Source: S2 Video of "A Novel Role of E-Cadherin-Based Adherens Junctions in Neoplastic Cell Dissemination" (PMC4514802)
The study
The authors seed transformed rat epithelial cells sparsely onto a confluent monolayer of non-transformed epithelial cells of the same origin, film them live, and ask what part cell-cell adhesion through E-cadherin plays in how the two populations interact.

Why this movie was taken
It is part of the basic description of the double-layered culture. The transformed cells are IAR-6-1 (IAR rat liver epithelial cells transformed with dimethylnitrosamine; they express E-cadherin but not N-cadherin). They carry EGFP, shown in green, which simply marks the whole cell. The monolayer is IAR-2 cells, treated as normal; they carry mKate2, but the red channel is not shown, so they are seen in grey by DIC only. Single panel, DIC and green combined, glass-bottom dish. The printed clock is in minutes, from 0' to 1280' over 65 frames, so about 20 min per frame. No scale bar is visible in the supplied frames.

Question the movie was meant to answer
How do the green transformed cells behave over time on the monolayer, in shape, position and contact with the cells around them?

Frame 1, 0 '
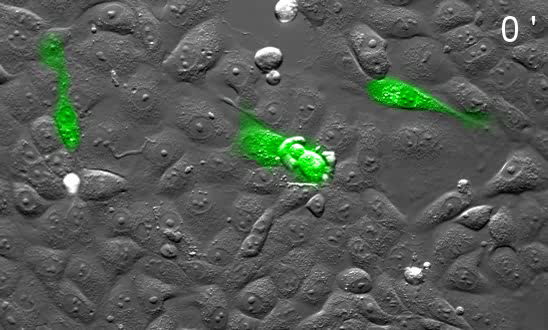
The system is two epithelial populations from one lineage. The IAR-2 cells form a flat sheet, normally held together when E-cadherin on neighbouring cells binds across the gap and couples through catenins to actin. The IAR-6-1 cells still make E-cadherin, but in other work from this line their junctions are radial and unstable and contact does not stop their protrusions (PMC2779654). The experiment asks whether that adhesion anchors them, or gives them a grip for crawling over the sheet or pushing into it.

At the start, the IAR-2 cells are mostly packed edge to edge, their nuclei and nucleoli clear in DIC, although smooth areas may be gaps or very thinly spread cells. The few EGFP-marked IAR-6-1 cells have already attached and mostly spread. Two are elongated, one drawn out between two wider ends and one tapering to a long, dim end, which suggests polarised, probably motile cells. The central group combines a broad spread region with rounded, blebbed bodies, probably more than one cell. In the same study's confocal movies, IAR-6-1 cells on top of the sheet are round and those beneath it are spread, so the rounded part may sit on top; division or death are also possible. A single frame cannot settle the height, and EGFP does not report junctions.

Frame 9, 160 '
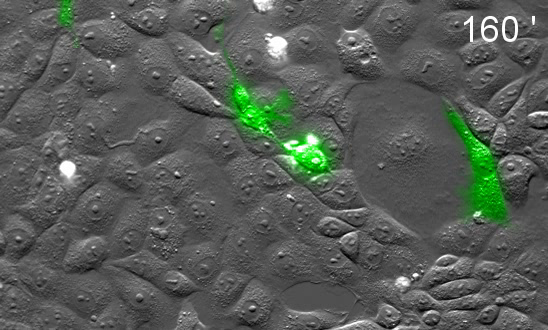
The IAR-6-1 cells are migrating individually, so contact with the sheet does not hold them in place. The left cell moves upward by about two IAR-2 cell lengths, trailing a thin tail, and is leaving the field. The right cell leads with its tapered end, which widens into a lamella while the opposite end narrows to a tail. It then turns down along the border of a smooth area, now clearly a huge, thin cell with a granular centre rather than a gap.

The central group was at least two bodies. The spread cell pulls away by 60' and elongates to 100–120', but by 160' its body has slid back about half a cell length toward the partner, its first front has thinned to a thread, and it sends a protrusion sideways, suggesting that its actin-driven front is repolarising. A strand still links it to the blebbed partner, which stays put; this could be an adhesive tether, a retraction fibre or a division bridge. The new protrusion is blurred across an IAR-2 cell, so it probably lies above or beneath it. IAR-2 cells also rearrange, and a gap opens in the lower sheet at 140'.

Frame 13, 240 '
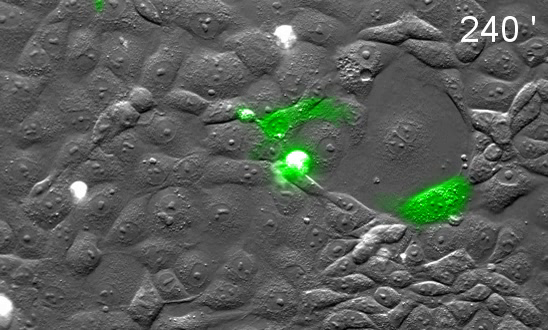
The two IAR-6-1 cells still in full view are turning by building a new front and pulling in the old rear. The right cell sends a lamella along the lower margin of the giant cell by 180', thins its tail to a thread, and has retracted it by 240', having moved about one IAR-2 cell length. Its path keeps to the giant cell's border, so junctions or edges there may guide it. Its blurred front overlaps the giant cell, but above or below remains unresolved.

The central cell takes two attempts: its side protrusion shrinks to a wisp at 180', its upper tail collapses into a bulb by 200', and only at 220' does a long side process grow out again, so that by 240' the body lies across its former axis. Actomyosin contraction probably drives both retractions. Its strand to the partner is no longer clear, making a lasting tether less likely. The partner rounds up in place, yet it still spreads a dim lobe to one side at 200' and another on the opposite side at 240'. That protrusive activity argues against simple death, and the cell may be rounding on top of the sheet or entering mitosis.

IAR-2 cells close the gap by 200'. Near the right cell's front, an unlabelled cell rounds at 200' and appears as two bodies at 220', probably a division.

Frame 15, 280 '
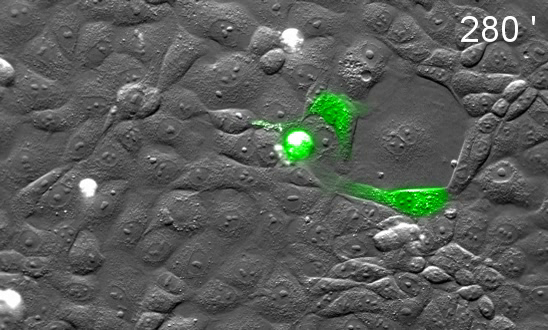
Both motile IAR-6-1 cells are now threading along the edges of the giant cell, which strengthens the idea that its borders guide them. The right cell sends a narrow protrusion along the lower border by 260'. By 280' this has thickened into an arm longer than the body, while the body narrows and shifts only slightly: the front extends first and the bulk lags. Its straight, sharp edge against the giant cell, and nucleoli of a single nucleus in focus with those of the sheet, suggest that the body lies wedged between IAR-2 cells; the faint tip could still be above or beneath them.

The central cell gathers its body forward by 260', leaving a beaded strand, probably retraction fibres. By 280' it bends around an unlabelled neighbour, with a new arm pointing down the giant cell's left side. Tension or junctions could define these paths, but EGFP cannot distinguish them.

The partner withdraws its spread part and becomes a smooth sphere by 260', still unsplit at 280'. Mitosis and death remain possible, but so does an ordinary rounded cell resting on the sheet, the form IAR-6-1 cells keep for hours in the same study's confocal movie of one on top. The giant cell's granular centre appears to hold two nuclei.

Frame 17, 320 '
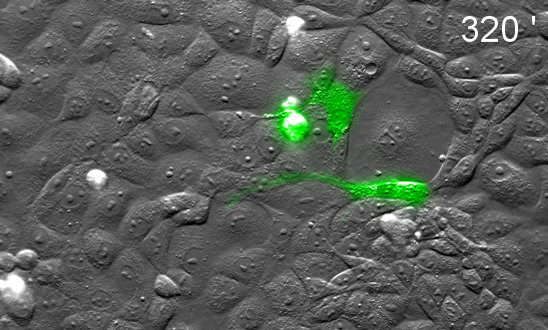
The right IAR-6-1 cell is now crawling well beyond the giant cell's border, so that edge is not its only path. By 300' its front has passed the giant cell's lower corner as a narrow neck opening into a faint fan. By 320' the front is a long, thin arm curving along the margins of smaller IAR-2 cells. The body follows only slightly, reshaped into a slim block against the giant cell. Actin-driven extension probably outpaces contraction and nuclear transport, slowed by squeezing between neighbours. The dim arm could lie under or over IAR-2 cells.

The central cell changes its mind: its arm nearly reaches the giant cell's lower corner by 300', then shortens by 320' as a dim lobe spreads upward. An unlabelled nucleus seems visible through that lobe, suggesting overlap with an IAR-2 cell. Its polarity is evidently unstable.

The partner looks lumpy at 300', when small refractile bodies lie against it beside the central cell's old beaded strand; by 320' its own outline is again close to a sphere. It has not formed two daughters. Death, delayed mitosis or a cell merely resting rounded on the sheet cannot yet be told apart.

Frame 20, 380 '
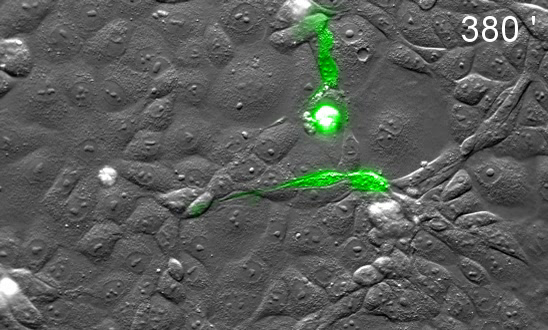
The right IAR-6-1 cell now pulls cytoplasm through a narrow path between IAR-2 cells while its nucleus waits behind. Its front reaches a raised unlabelled cell by 360', and cytoplasm then fills the arm. By 380' the cell is an hourglass, pinched where IAR-2 margins meet, and nucleoli are visible only in the rear half, which has moved forward about one cell length since 320'. Rear actomyosin contraction probably drives contents through this constriction, with nuclear passage likely limiting. The IAR-2 margins stay close around it, which fits movement within the sheet, though the blurred tip overlaps the raised cell at an unknown height.

The central cell commits to its upward lobe, narrowing from a broad body into a slim, sharp-edged column between two large IAR-2 cells; its rear draws in, leaving beaded fibres.

The rounded partner is no longer fixed: it shifts sideways by roughly half an IAR-2 cell length, or about its own diameter, bright and with small bodies against it. It is probably loosely attached on top, carried by a tether or by the shifting sheet, or crawling slowly; whether it is healthy is unclear.

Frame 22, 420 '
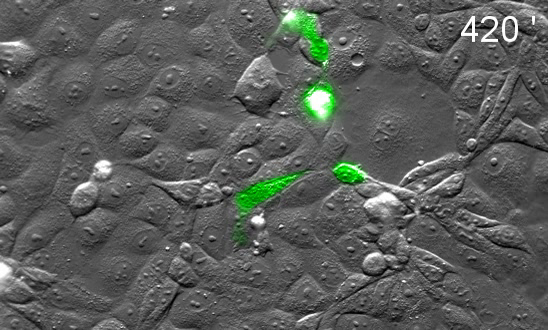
The right IAR-6-1 cell is stretched almost in two, with its front ahead of a constriction and its nucleus still behind it. By 400' the neck of the hourglass has become a gap with almost no EGFP between a long front and a compact rear body. A nucleolus shows in the rear body at 420', whereas none is clear in the front. A single nucleus was visible before the pinch, and nothing like mitotic rounding preceded it, so this is probably one cell joined by a neck too thin to see in EGFP; two cells end to end cannot be excluded from these frames alone. Nuclear squeezing between neighbours is probably the slow step.

The front forks at 400', then by 420' has lost the arm toward the raised cell and extends a dim one downward, so competing fronts again settle on one.

The central cell pulls its rear upward, leaving a beaded strand toward the rounded partner, which also shifts upward; towing is plausible again. Beside it, a flat IAR-2 cell contracts sharply, leaving retraction fibres and a smooth gap. Mitotic rounding or a local loss of adhesion could explain this. The central cell's dim lobe reaches toward that gap, but whether it caused the contraction is unknown.

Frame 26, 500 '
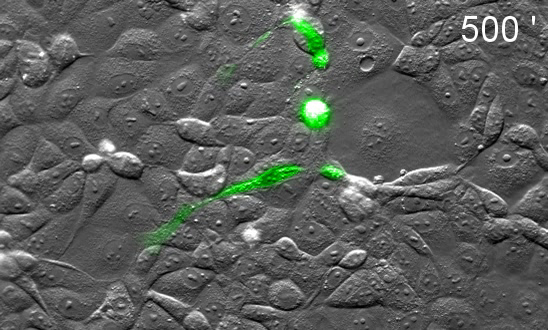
The right IAR-6-1 cell brings its nucleus through the constriction. It loses its downward arm by 440', and at 460' the two swollen parts are continuous again, with a nucleus at the bend. By 480' three nucleoli lie in the front part, and the rear part, pale and small, no longer shows one. A thin EGFP bridge remains visible between them at 480', so this is one cell whose nucleus crossed between 440' and 480'. The rear then halves in outline while the front grows by a similar amount, which fits cytoplasm being squeezed forward, probably by rear actomyosin contraction. By 500' a dim, fanned front reaches more than a body length along IAR-2 borders.

The central cell moves cytoplasm down to touch the rounded partner at 440–460', then withdraws, so this contact between IAR-6-1 cells is brief; EGFP cannot show whether a junction formed. Its opposite end extends a thin, dim-tipped process past the former gap. The partner separates as a smooth sphere, still undivided.

The contracting IAR-2 cell becomes two bodies by 440' that then flatten, so its contraction was probably mitotic rounding and not a response to the IAR-6-1 lobe.

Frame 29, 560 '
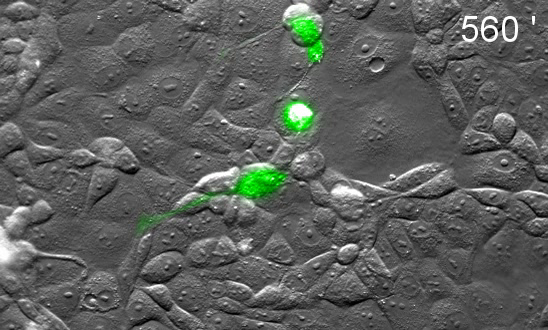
The right IAR-6-1 cell finishes a delayed rear retraction. At 520' the shrunken rear joins the front through a tapered neck, by 540' it has been drawn in, and by 560' one swollen body ends in a short point. With its nucleus already forward, the trailing cytoplasm follows within about 40 min. Actomyosin contraction probably pulled in the rear, which advances about one IAR-2 cell length, while the front stalls and thins. Unlabelled cells bulge around the body, and a rounded one sits where the rear was, so the sheet apparently refills the path.

The central cell's process extends slightly to 520', then thins to a faint thread as its body becomes compact, another abandoned front. A rounded, EGFP-poor cap beside it may be an overlapping IAR-2 cell. The partner stays spherical and undivided, 300 min after first rounding, making normal mitosis unlikely; a living cell resting on the sheet, or a dead one with an intact membrane, would both look like this.

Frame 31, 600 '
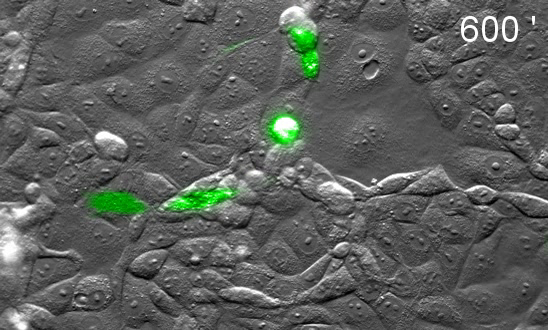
The right IAR-6-1 cell revives its stalled front and again becomes an hourglass. By 580' its thin arm opens into a broad lobe while the body stretches after it, leaving a faint tail. By 600' lobe and body are two spindles of similar length, pinched where IAR-2 margins meet, both farther along the path. Cytoplasm is probably being driven forward through a narrow opening. A dim line of EGFP still crosses the pinch, so the two spindles are probably parts of one cell, as they were at the earlier constriction. The rear spindle has crisp relief, whereas the front one is smooth, blurred and without a clear DIC edge. It therefore probably lies under the IAR-2 sheet, though a lobe above cannot be excluded; in the same study's confocal movie an IAR-6-1 cell that had crossed the sheet spread at the substrate beneath it.

The central cell lengthens toward the partner as its beaded strand fades, and its abandoned side process dwindles to a faint distal segment. The partner drifts farther away, still spherical and undivided. Near the giant cell's far side, a rounded unlabelled cell becomes two bodies, probably a division.

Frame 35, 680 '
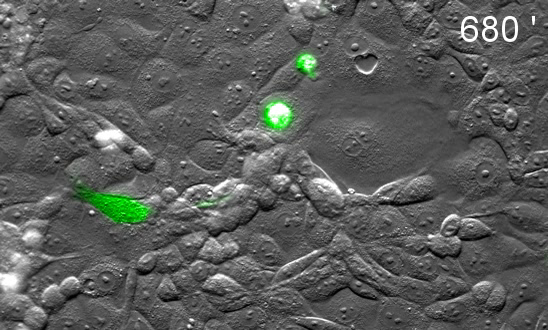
The right IAR-6-1 cell brings most of another rear forward through a narrow neck. The rear spindle shrinks by 620', and a thin EGFP-positive neck links it clearly to the front by 640'. The front spreads and sends out a downward lobe, then by 680' drops it and points upward. Between 660' and 680' the rear empties, leaving one compact body and a faint strand behind, either a retraction fibre or a remaining tail. Actomyosin contraction probably drove this final, fast step. Unlabelled cells close over the vacated path, consistent with passage within or beneath the sheet.

The central cell tears apart: its lower end separates as a blebbing cluster by 620' and rounds into a small body, while the upper part moves away with its unlabelled cap and largely leaves view. Contractile pinching or death could explain this. Its abandoned side thread curls and disappears. The partner stays spherical and undivided.

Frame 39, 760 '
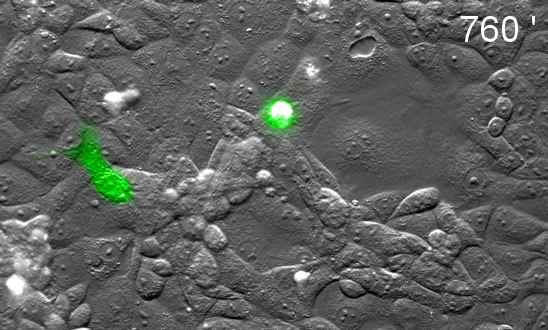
The right IAR-6-1 cell finishes clearing its old rear and turns into a new path. The strand behind it is still a tail: it joins the body at 700', shortens by 720', and is gone by 760'. The body hardly advances until the front opens into a dim lobe at 740'. By 760' cytoplasm has filled that lobe, and the cell moves upward with a rounded rear and two competing protrusions, one broad, one thread-like. The lobe at 740' seems to overlap an unlabelled nucleus, which fits passage beneath or over an IAR-2 cell.

The small body left by the central cell loses its EGFP between 680' and 740' while a refractile remnant persists. It probably died and leaked its cytoplasm, though bleaching or quenching is possible. The rounded partner stays bright and undivided 500 min after rounding, so its membrane is probably still intact.

IAR-2 cells crowd into a ridge across the vacated path, their straight margins suggesting tension.

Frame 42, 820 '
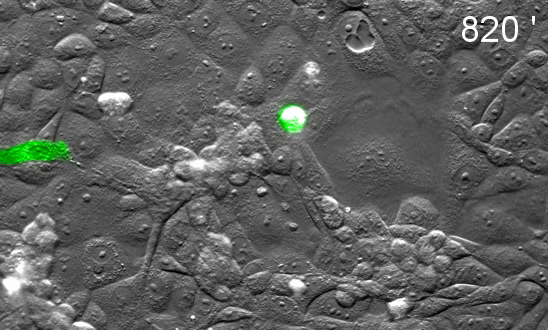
The IAR-6-1 cell settles its competition between two fronts in favour of the thinner one, so its upward course was only a brief detour. At 780' both protrusions persist while the rear draws in. By 800' the side thread has thickened and opened into a dim fan, the upper lobe is shrinking, and the rear tapers to a point. By 820' the cell is a straight band with its front beyond the field edge and short retraction fibres at its blunt rear. Probably actin growth and adhesion stabilised the side front, and actomyosin contraction then pulled in the other two ends. A nucleus-like oval stays in focus with neighbouring IAR-2 nuclei, and unlabelled cells border the band closely, which fits a body lodged within the sheet; the faint fan's height remains unknown.

The rounded partner drifts slightly, still bright and undivided. A gap in the lower IAR-2 sheet opens by 780' and closes by 820' with no IAR-6-1 cell visible nearby, so the sheet also tears and reseals by itself, while IAR-2 cells pile up near the giant cell.

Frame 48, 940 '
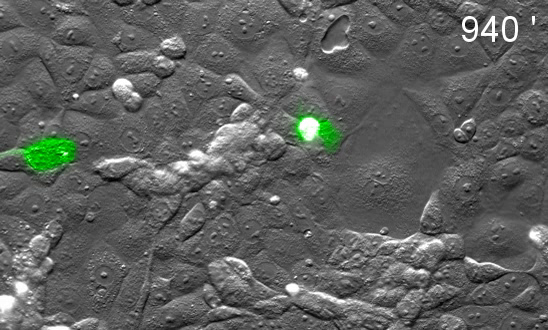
The rounded IAR-6-1 partner begins to respread, which shows that it is alive after more than 600 min as a sphere. A weak EGFP skirt appears by 880' (fainter haze at 840–860' could be glow from the sphere), a lobe points away from the giant cell at 900', a second emerges toward the giant cell by 920', and by 940' that one is a distinct, textured tongue while the first has faded. The refractile sphere persists above or beside it. Probably the cell is pushing an actin-driven pseudopod onto or between IAR-2 cells while its bulk remains on top; in the same study's confocal side view, an IAR-6-1 cell enters the sheet in this way, foot first. A second, hidden IAR-6-1 cell is possible. No division is visible.

The other IAR-6-1 cell pulls its front back by 840–860', becomes a compact block, then lengthens and by 920–940' sends a thin process forward again, its body barely moved. Contraction and extension thus alternate without net travel.

A lower IAR-2 gap opens at 900' and closes by 920', again with no IAR-6-1 cell beside it.

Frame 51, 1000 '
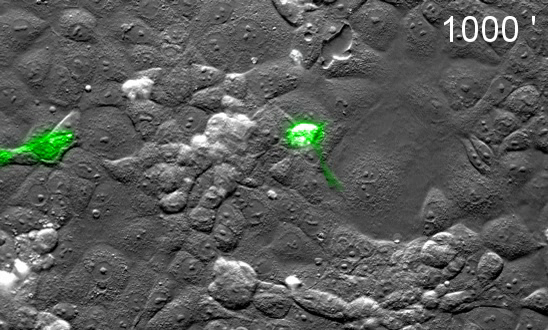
The long-rounded IAR-6-1 partner is now plainly alive and polarising. Its refractile sphere flattens into a lumpy oval while the tongue swings downward by 960', so the body itself is respreading and a second, hidden cell is less likely. By 980' it has a downward arm, a dim lobe over the giant cell's edge and a haze on the opposite side; by 1000' only the downward arm persists, longer and fanned at its tip. Actin-driven fronts probably competed, with adhesion stabilising one. The arm runs down the giant cell's left side, as the central cell's did at 280', again suggesting guidance by that border; its height is unresolved.

The other IAR-6-1 cell advances its front again: by 1000' its thin process has thickened and swollen beyond a narrow neck, while the rear barely moves, so cytoplasm is probably being pushed forward.

The central IAR-2 ridge shortens into a heap as cells at its flanks become distinct, so the sheet is still redistributing its crowding.

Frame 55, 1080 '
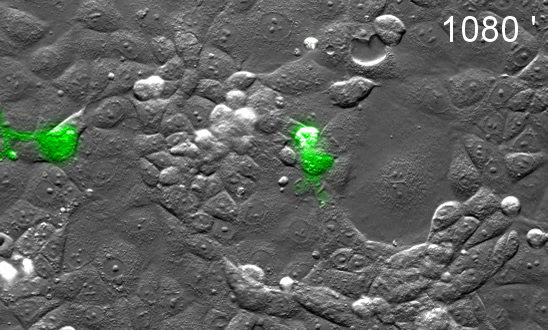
The long-rounded IAR-6-1 partner is probably entering the sheet. At 1020' its arm swells at the tip; at 1040' the arm dims and frays where it crosses an unlabelled neighbour. By 1060' a compact EGFP-rich body has formed below a narrow waist, and by 1080' it has grown, the refractile part has shrunk somewhat, and a faint forked front leads downward. A rounded cap above with a spread foot is the profile IAR-6-1 cells show in the same study's confocal side view while crossing the monolayer, so cytoplasm may be passing from a cap on top into a foot among or beneath IAR-2 cells. Depth and nuclear transfer are not visible here, and the crossing is not complete. The neighbour contracts to a small rounded body as the lobe fills its place, perhaps displaced by it, or pulling back independently and opening a path.

The other IAR-6-1 cell fills its front by 1020–1040', then thins in the middle to a thread by 1080', its rear rounded and almost stationary. An oval like a nucleus lies in that rear at 1000–1020', so the front is probably a cytoplasmic extension.

IAR-2 cells below and beside the giant cell bunch into thick cords along its margin, probably through contraction, so the sheet itself is remodelling strongly.

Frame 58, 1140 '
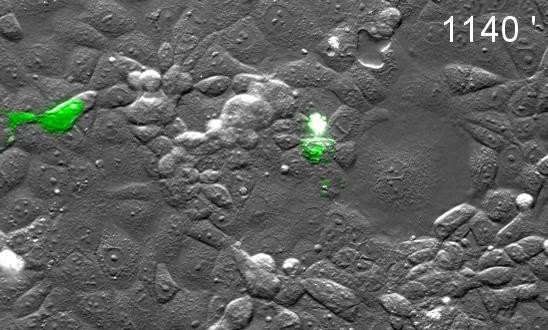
The long-rounded IAR-6-1 cell fails to complete its entry. At 1100' its lower body still spreads several thin arms, but by 1120' a narrow EGFP-poor gap separates it from the refractile cap. By 1140' the body has contracted into a coarse, blebbed cluster beside the cap, leaving EGFP-positive fragments where its front had been, while the cap turns knobbly and very bright. Contraction probably tore the front from its attachments. The blebbing and fragmentation suggest death, but a failed protrusion or two overlapping cells remain possible.

The other IAR-6-1 cell still has not retracted its rear. Its bridge narrows to a faint line at 1120', then thickens into a short neck at 1140', so front and rear belong to one cell. The rear lengthens backward along an unlabelled margin instead of following the front, while the front lobe shrinks, so the two ends probably still pull against each other.

The IAR-2 heap merges into a smoother dome, while cords below the giant cell loosen into separate cells, so crowding is again being redistributed.

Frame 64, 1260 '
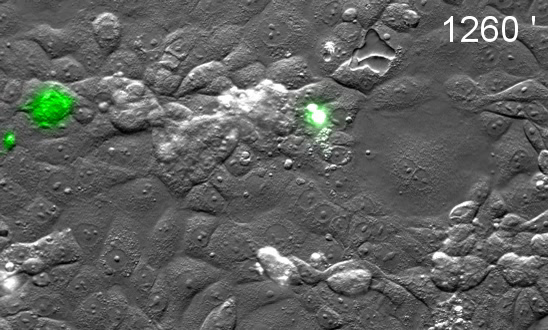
The IAR-6-1 cell near the field edge ends its tug-of-war by giving up its front. The front lobe has collapsed by 1160', leaving a neck and thread to a small refractile attachment; this still holds at 1220' and has broken by 1240', stranding an EGFP-positive piece, while the body, barely displaced, rounds up by 1260'. Contraction probably won over adhesion, with the thread as a retraction fibre. The blurred, granular body may be rising out of the sheet's plane, entering mitosis or dying.

The other IAR-6-1 cell's blebbed lower cluster loses nearly all its EGFP between 1160' and 1200' while refractile granules remain, strengthening death with leakage. By 1220' granules ring an unlabelled neighbour's nucleus, so that cell may be taking up debris, or its own granules may be showing. The cap stays bright, so the parts no longer share cytoplasm, or were separate cells.

The IAR-2 heap compacts into a broad mass whose cell outlines blur, possibly through stronger cohesion and contraction. A stretched cell linking it to the cord below lets go by about 1220', suggesting that the sheet remains under tension. The cavity above the giant cell is not a tear: it began as a small round vacuole beside an IAR-2 nucleus, has enlarged over hours, and now becomes angular and crossed by a strand.

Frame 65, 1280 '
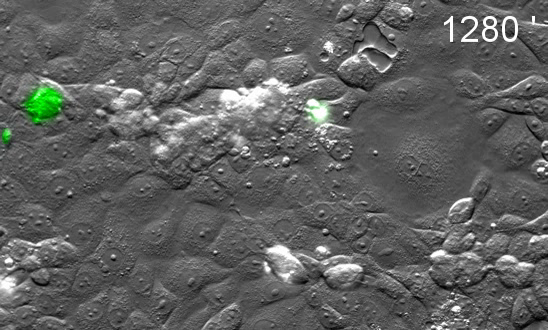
The IAR-6-1 cell near the field edge stays rounded and contracts further, its blurred halo giving way to a smaller, sharper, coarsely textured body that shifts slightly, with no new front. It shows no division, so mitosis, stalled contraction and early death all remain possible. Its small EGFP-positive fragment persists nearby, unrejoined. The other IAR-6-1 cell's cap is lumpy and strongly refractile with a weaker green halo, perhaps leaking EGFP, though its glare makes this uncertain.

The IAR-2 sheet changes more. The raised clump beside the rounded cell loosens into small knobs and flatter cells, while a straight margin spans from that cell toward it, probably under tension. The enlarged vacuole-like cavity above the giant cell changes shape as a neighbouring cell bulges, but stays open.

Across the movie, IAR-6-1 cells repeatedly extended fronts along IAR-2 borders and brought their rears through late, as single bodies pinched between neighbours, with only transient contacts between separate IAR-6-1 cells. Several episodes suggest passage within or beneath the sheet, but EGFP with DIC cannot prove depth or E-cadherin's role.

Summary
IAR-6-1 cells migrate through contact with an IAR-2 sheet that itself divides, tears, reseals and piles up. Each motile cell extends a thin front, probably actin-driven, often along IAR-2 borders; its bulk follows late, probably by actomyosin contraction. At 0' most are elongated beside a blebbed, rounded partner. By 160' one is leaving the field and the central cell has drawn out from that partner. The right cell follows the giant cell's edge (180–280'), then narrow paths among smaller cells. It is pinched almost in two at 400–440', and its nucleus appears in the front part by 480'; delayed rear retractions follow at 520–560' and 660–760'. IAR-2 cells close over its path.

Not every advance succeeds. The central cell repeatedly changes direction and tears at 620'; its small remnant loses EGFP by 740'. The partner, spherical from 260', respreads from 880' and seems to push a foot into the sheet by 1080', but its lower body blebs by 1140' and loses EGFP by 1200'. The right cell stretches toward the field edge, loses its front by 1160' and the last thread to it by 1240', and is rounded at 1280'. I saw no clear IAR-6-1 division.

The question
The movie answers partly. It clearly shows that contact with the monolayer does not immobilise these IAR-6-1 cells: they elongate, repolarise and travel (160', 280', 380'), and the central cell and its partner re-contact only briefly (440–460'). This fits earlier work in which IAR-6-1 contacts do not halt protrusion and their junctions are unstable (PMC2779654). They also stall, round and fragment (1140', 1280'), so behaviour varies among very few cells.

Position is less certain. Sharp body edges and in-focus nucleoli between IAR-2 cells (280', 380'), the smooth front without a DIC edge (600') and IAR-2 closure afterward (560', 680') favour passage within or beneath the sheet. The same study's confocal movies show round cells on top, and spread, elongated ones below, so the partner's long spherical phase (260–880') was probably spent on top and its foot at 1060–1100' was probably an attempted entry. Without z-sections here this remains probable. Nothing in this movie shows junctions, so E-cadherin's role, whether in anchoring or traction, is unanswered.

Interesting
1. One IAR-6-1 cell stayed spherical and undivided for about 620 min, then respread (260–880'). It may have waited on top until a weak IAR-2 junction opened, or slowly built adhesions of its own; an abandoned mitosis is less likely. The respreading is fairly certain, the cause is not. Confocal z-series with E-cadherin marked in the sheet, plus a chromatin marker, would distinguish these.

2. Two IAR-6-1 cells followed the giant, apparently binucleate IAR-2 cell's border (180–280'), and the rounded partner's arm later did too (1000'). Weak junctions, tension or a height step could guide them. Guidance is moderately likely but rests on few cells. Track many cells against border type, with E-cadherin imaging, laser cuts and E-cadherin depletion in either population.

3. IAR-2 gaps opened and resealed with no visible IAR-6-1 cell nearby (780–820', 900–920'), while cells heaped up (1000–1280'). Fluctuating sheet tension could open routes for invaders. The gaps are clear, the link speculative. Compare IAR-2-only cultures, traction maps and myosin inhibition.

